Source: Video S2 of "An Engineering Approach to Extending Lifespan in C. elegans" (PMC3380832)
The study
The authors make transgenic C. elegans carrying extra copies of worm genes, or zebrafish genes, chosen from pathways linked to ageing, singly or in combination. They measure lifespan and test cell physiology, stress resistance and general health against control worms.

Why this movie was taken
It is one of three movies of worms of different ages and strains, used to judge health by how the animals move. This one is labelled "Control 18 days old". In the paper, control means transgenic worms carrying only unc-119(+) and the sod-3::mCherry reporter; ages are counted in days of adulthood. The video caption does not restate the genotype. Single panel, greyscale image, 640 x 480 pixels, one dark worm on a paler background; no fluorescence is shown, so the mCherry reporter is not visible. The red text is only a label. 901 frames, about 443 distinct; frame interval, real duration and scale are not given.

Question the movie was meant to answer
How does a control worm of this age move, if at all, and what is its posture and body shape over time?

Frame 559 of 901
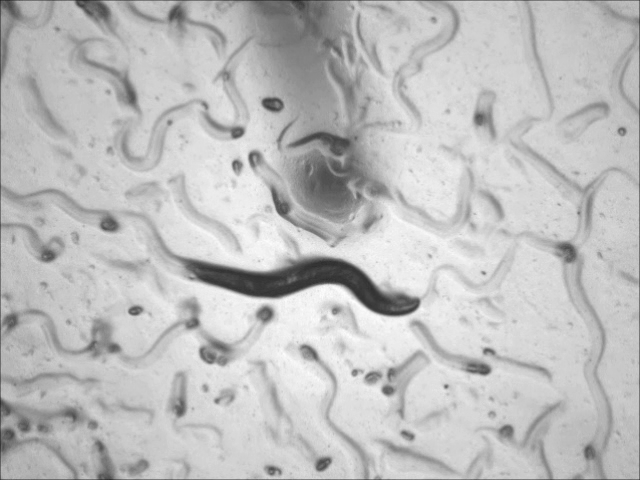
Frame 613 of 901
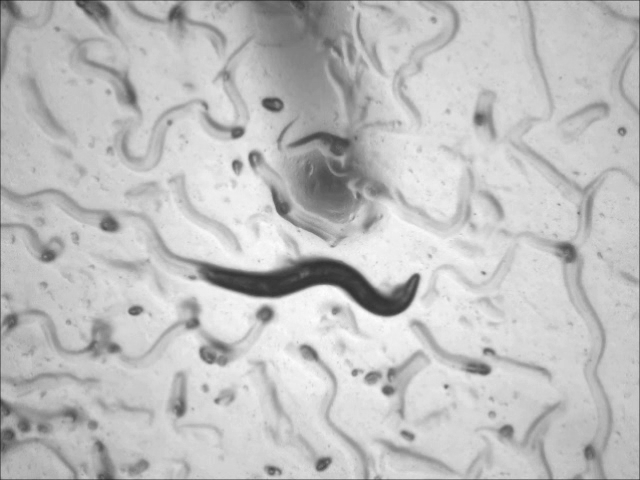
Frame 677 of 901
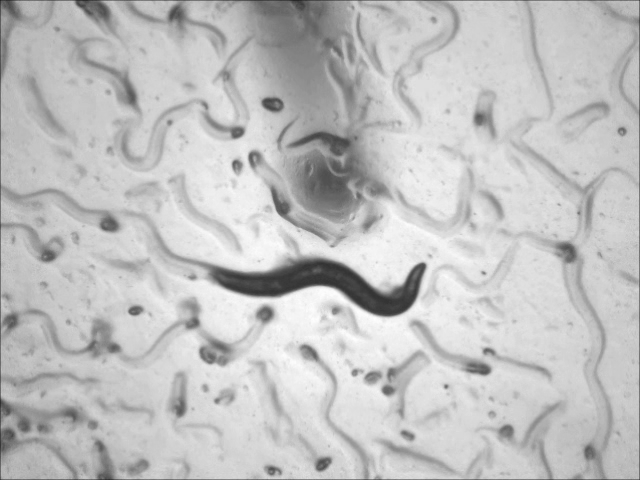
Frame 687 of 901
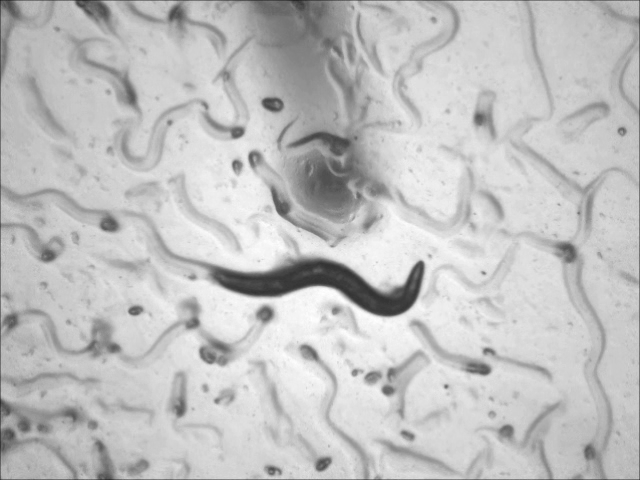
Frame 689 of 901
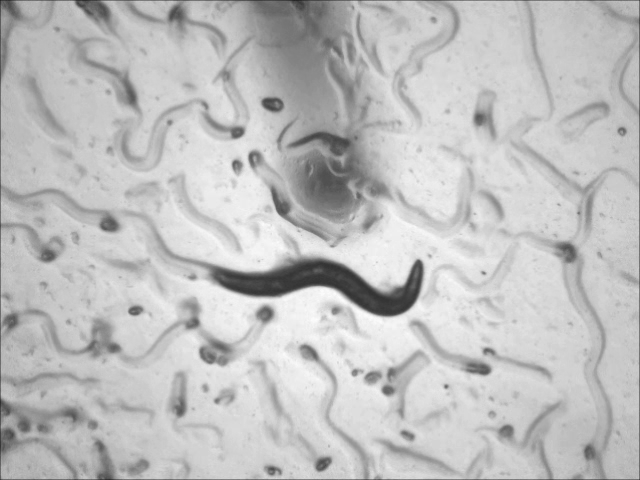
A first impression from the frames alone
The early head hook probably becomes the front trunk bend, so a head bend does seem to pass backward along the body, extremely slowly. Seen: before about 559 the last inward curve lies at the very end of the worm, as the head hook. By 677-745 a curve remains at nearly the same place on the agar, but a clear length of body now extends beyond it, and pale trunk marks have moved forward through the bends by about an eighth of a body length. In body coordinates the inward curve has therefore moved from head to neck. Only then does the head make its largest outward bends (796-861). Established: in crawling worms a head bend travels tailward while staying nearly fixed on the substrate, and the head then bends to the other side. Inference: the early one-sided bias may be one phase of a nearly stalled body wave, and the later outward lean its next phase. The notes looked only for outward counter-bends passing backward and treated the bias and the advance as separate events; this reading joins them and weakens the claim that head bending is fully uncoupled from the trunk.

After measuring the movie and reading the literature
Old worm stalls, then crawls one short step
One 18-day-old control worm lies almost still while its head nods, then glides forward once by about an eighth of its body length, and in that glide the bend at its head passes back to its neck as in ordinary crawling.

The first reader proposed that the inward hook at the head of an 18-day-old control worm later becomes the bend behind the head, so a body wave passes backward, extremely slowly. For one bend in one worm, the pixels bear out the first part. The background does not move. Trunk marks creep 3-4.5 px over the first 541 frames, then the body advances 32 px along its own track by frame 745 and stops. The boundary of the inward bend moves from 184 to 138 px from the tail, and finally to 133, while a pale mark keeps its material distance at three thresholds. This passes the reader's refutation test: the bend does not keep its body position, and the trunk moves as well as the head.

Several measurements narrow the claim. The movement is a stall, one bout and a stall, with the trunk pattern moving in 6 of 250 frame pairs, then 73 of 73, then 0 of 59. The bend is not exactly fixed on the agar: its boundaries slip back 10-12 px during the bout. The early hook is intermittent, nearly flat at frame 541 and reversed at 379, and part of its outline is a pale lump fixed to the agar. After 745 the head's reach is mostly straightening.

The interpretation, that the early bias is a held phase of a stalled wave and so weakens head-trunk uncoupling, is only partly supported. The direct test went against it: none of five head excursions before the bout moved the trunk boundary by more than 2 px, and no head-leading lag was found, although the same measure finds one in the 10-day worm. What was transmitted is the single bend held as the bout began. The backward slip argues against pure passive sliding, but muscle activity is not seen, so cause and mechanism remain untested. The outward head bend does not travel before the clip ends.

Bends move tailward in both other movies, in 157 of 157 and 80 of 109 frame pairs, so the behaviour is ordinary crawling; the long stall appears in neither. The source paper says only that surviving controls at this age show limited mobility, and the figures viewed plot no movement. The nearest paper opened already describes head-casts that stop before mid-body, are biased by the preceding propagated bend and increase when the wave slows. Others describe path-following on agar, preserved swimming coordination in old worms and irregular head movement with senescence. What is left is one more example, in one old worm.

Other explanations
1. Head straightening alone. Against, for 545-745: trunk marks, tail and two rear boundaries move too. For, after 745: 0 of 59 pairs show trunk pattern movement. Probability as the whole cause 0.03.
2. Fixed pale lump giving a false hook. For: it shapes the inner outline. Against: it cannot move trunk marks or a boundary 184 px from the tail. Whole cause 0.03.
3. Camera drift or splice. Against: 0.0 px shift. Below 0.01.
4. One uniform, extremely slow wave. Against: 6 of 250, 73 of 73 and 0 of 59 pairs moving. For: slight creep in the stall. Probability 0.05.
5. Head casts uncoupled from the trunk, with the advance a separate event in which the body follows its own track and so carries back whichever bend was there. For: 0 of 5 casts moved the trunk boundary; body stays on its track. Against: boundaries slip 10-12 px backward on the agar, so the body does not merely slide through a fixed curve; the bend carried back is the one held as the bout began. Probability 0.45 for this narrower claim.
6. Head held by the lump until it breaks free. For: head clears it around 591-641, in the bout. Against: the trunk was already moving by 575 (boundary 178 px). No force data. Probability 0.1 as a contributing cause of the stall.

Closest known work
NEAREST, PMC7014571 (opened in passages): head bends either propagate to the tail or are head-casts ending before mid-body; casts are side-biased by the preceding propagated bend and start at restricted phases; slowing the propagated-bend cycle increases them. Same: slow wave with one-sided casts that do not propagate. Differs: no old worms in the passages read. Left as new: only one example in one 18-day worm.
PMC3391229 (opened in passages): curvature is generated at the head and passes backward; body follows the head's path with little slip. Same kinematics; no ageing in passages read.
PMC2877737 (opened in passages): N2 curvature matrices to day 16 show strong slowing with coordination 'strikingly preserved until very old age'. Differs: swimming.
PMC3604732 (opened in passages): head movement relative to body on agar becomes more irregular with senescence. Differs: measured in forward movement, rest excluded.
PMC4656132 (opened, a check, only reference-list hits; abstract): maximum velocity declines with age.
PMC11317559 (opened): posture-dynamics model; nothing on this event in passages read.

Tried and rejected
Head-tip position from the skeleton was unreliable before about frame 700 (length jumps), so curvature was re-plotted from the tail and checked with the outer edge and three thresholds. Band speeds were compared across movies: 0.55 px/frame (10-day), 0.225 (quadruple, frames 381-901) and 0.25 in this worm's bout. Frame rate and scale are not given and tail segmentation is imperfect in both other movies, so these were not used as an age effect. The view in the 40-day movie shifts 16 px around 301-351. The first draft said the bend stayed fixed on the agar within 5 px; the boundary test in a check narrowed that.

